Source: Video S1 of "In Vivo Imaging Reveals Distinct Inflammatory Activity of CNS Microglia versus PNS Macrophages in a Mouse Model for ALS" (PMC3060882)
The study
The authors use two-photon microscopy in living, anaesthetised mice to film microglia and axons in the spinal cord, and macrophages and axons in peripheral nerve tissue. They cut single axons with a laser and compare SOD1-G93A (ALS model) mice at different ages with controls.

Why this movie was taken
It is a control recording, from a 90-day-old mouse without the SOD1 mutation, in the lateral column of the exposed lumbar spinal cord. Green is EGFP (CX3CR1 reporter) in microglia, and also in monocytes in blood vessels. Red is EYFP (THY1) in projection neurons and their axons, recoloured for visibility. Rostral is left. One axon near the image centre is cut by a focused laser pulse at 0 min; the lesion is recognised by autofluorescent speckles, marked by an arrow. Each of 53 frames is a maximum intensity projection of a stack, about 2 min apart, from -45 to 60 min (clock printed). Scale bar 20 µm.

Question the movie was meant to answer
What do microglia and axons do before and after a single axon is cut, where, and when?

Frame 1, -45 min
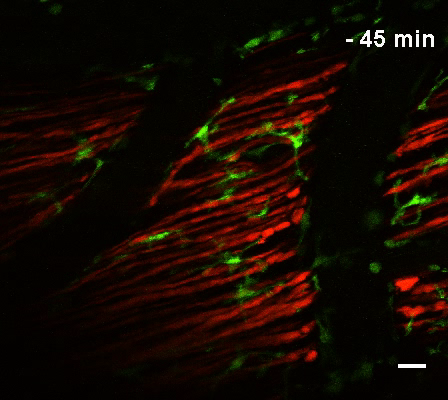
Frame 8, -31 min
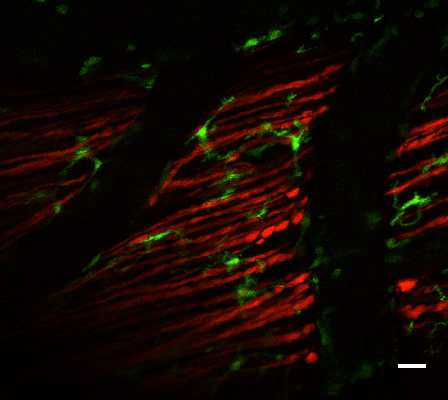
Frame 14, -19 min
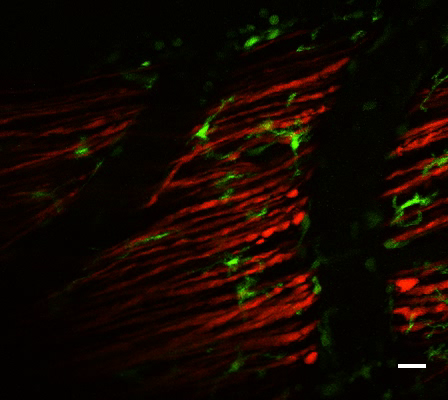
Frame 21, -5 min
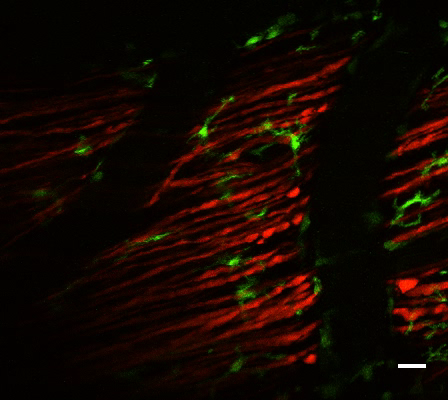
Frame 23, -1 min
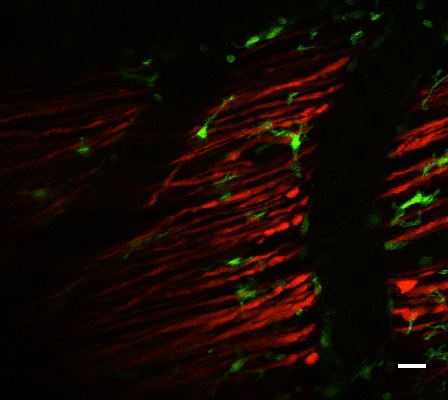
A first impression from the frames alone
Fewer brief, rounded EGFP cells appear in the vessels after the cut. Before the cut, several sampled scans (-43, -25, -17 and -7 min) show groups of rounded EGFP cells in the wide vessel, and rounded cells also recur in the zone above. From 1 to about 56 min the sampled wide-vessel scans are nearly empty apart from the stationary dim cell, with only isolated exceptions (about 14, 26 and 54-56 min). A few reappear at 58-60 min. CX3CR1-EGFP monocytes patrol endothelium, and a cell that appears whole in a slow stack must be moving slowly or adhering. Inference: adhesion, crawling or flow may have dropped after the pulse, even though the vessel itself was not targeted. A focal shift at the cut, changed scan settings, slow drift in anaesthesia or blood pressure, and sparse sampling are strong alternatives. The notes treat these cells only as background.

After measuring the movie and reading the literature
Round vessel immune cells drop around axon cut
In one control mouse, round green immune cells in and near spinal cord vessels became several-fold rarer within about ten minutes of a laser cut to one axon, but no uncut control of that mouse, flow measurement or agreeing repeat shows that the cut was the cause.

The decisive tests are missing: no sham pulse, no uncut recording of this mouse, no flow dye. What follows concerns one control mouse.

CX3CR1-EGFP monocytes that look whole in a two-minute stack must be slow or stuck. Such rounded cells appear in the wide vessel in 22 of 23 scans before the cut but in 9 of 26 scans from frame 26 to 51; in the zone above, in 23 of 23 and 12 of 26 (views). Means fall from 2.7 to 0.35 and from 3.3 to 0.65. The narrow left vessel was too sparse to show a change.

The fall is not a detection failure. Frames 26-28 return to pre-cut depth and the wide vessel is empty; synthetic cells are recovered equally before and after. The apparent return at 58-60 min coincides with doubled noise and a changed depth, so it is not evidence of recovery.

Timing gives a mixed answer. The wide vessel's early decline rests on its first three scans; without them, a step at the cut beats a smooth decay. That favours an abrupt change. But the zone above keeps 2.8 cells per scan in frames 24-28 and breaks near frame 28, about 8-10 min later. When trend and step are fitted together, frame 24 is not a privileged position: rank 4 of 41 in the wide vessel, 35 above, 14 summed.

Other movies do not settle it. No opened movie repeats a lasting drop. S5, a mutant, shows a temporary trough: 4.2 cells just after the cut, 0.5 about 10-24 min later, then recovery, with sensitivity intact. I first dismissed this and now report it as an uncertain partial echo, picked after seeing the data. S3 shows no lasting drop, uncut S6 is steady, S9 and S2 cannot test it, and S7 was not opened.

The paper notes monocytes in the vessels; in the passages read and Figs 1 and 2 it does not count them. Naive mice have few interacting CX3CR1 cells in spinal vessels, so the cell-rich early scans may be the unusual ones (inference). Brain contusion raises rolling, the opposite direction.

The decline is seen; its cause is untested. I give a systemic or preparation event near the cut about 40%, slow drift 22%, an effect of the cut 18%, imaging change 10% and chance 10%. Sham pulses with plasma dye, and uncut recordings of equal length, would decide.

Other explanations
1) The cut (or heat/light of the pulse) lowers adhesion or changes flow in nearby vessels: about 18%. For: wide-vessel break at frames 23-24; added step at 24 after a smooth trend x0.34 (bootstrap p=0.05), x0.18 without frames 1-3 (0 of 120 simulations); temporary trough in S5 about 10-24 min after its cut. Against: the zone above shows no significant step at 24 (p=0.13-0.17) and breaks later; S5 counts do not fall at first (4.2 in frames 13-17) and then recover; S3 shows no lasting drop; S1 is one mouse.
2) Slow session-long drift after surgery: about 22%. For: the wide vessel is richest in frames 1-3; with all frames a decay ties with the step there. Against: without frames 1-3 neither region declines before the cut, and steps fit better.
3) Acquisition or depth change hides cells: about 10%. For: lumen noise slightly lower after the cut, depth drift after frame 29; changed averaging could dilute fast cells. Against: frames 26-28 match depth, tissue intensity stable, injected static cells recovered. Leading account of the 58-60 min 'return'.
4) Chance waves of rare cells: about 10%. For: S5 shows that such counts can swing widely. Against: length of the low period; modest overdispersion (phi 1.2-1.5).

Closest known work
Nearest opened: PMC5332504 (passages). Same: CX3CR1-GFP cells in mouse spinal vessels by two-photon; naive mouse about 1 interacting cell per 10 min, up to about 15 crawling after immunisation. Differs: EAE over days, no axon cut. Left as new: a within-session fall near a single-axon cut, in one mouse, cause unknown.
PMC3610295 (opened, passages): after brain contusion, rolling in pial venules rises from 8.1 to 25.7/100 um/min within 2 h: opposite direction, far larger injury.
PMC5742122 (opened, passages): patrolling-monocyte review; preparation and restraint can alter leukocytes and flow. No axon cut.
PMC4437044 (not opened, listing only): two-photon axonal dieback and blood flow after spinal injury; listing does not mention vessel monocytes.
No match found in six searches.

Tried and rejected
My first reading, slow drift as clearly best, was weakened: the pre-cut decline depends on frames 1-3. Against a cut-locked step: with trend and step fitted together, frame 24 ranks 4th of 41 positions in the wide vessel, 35th above, 14th summed.
My first dismissal of the S5 dip was also too strong: a 12-scan window blurred it. Re-measured: 2.92 per scan before, 4.20 in frames 13-17, 0.50 in 18-25, 2.60 in 26-40; lowest 8-scan mean elsewhere 1.88; injected cells recovered 98-100%; views agree. The window was chosen after seeing the data, and depth differs from pre-cut (0.85-0.89 vs about 0.94) though similar across frames 13-25.
Rejected: focal shift for frames 26-28; lost sensitivity; repeated frames. S9's count falls from 4 to below 1, but its outline includes microglial processes and one clear cell is lost. S3 has five zero scans in frames 22-26, but similar runs elsewhere.

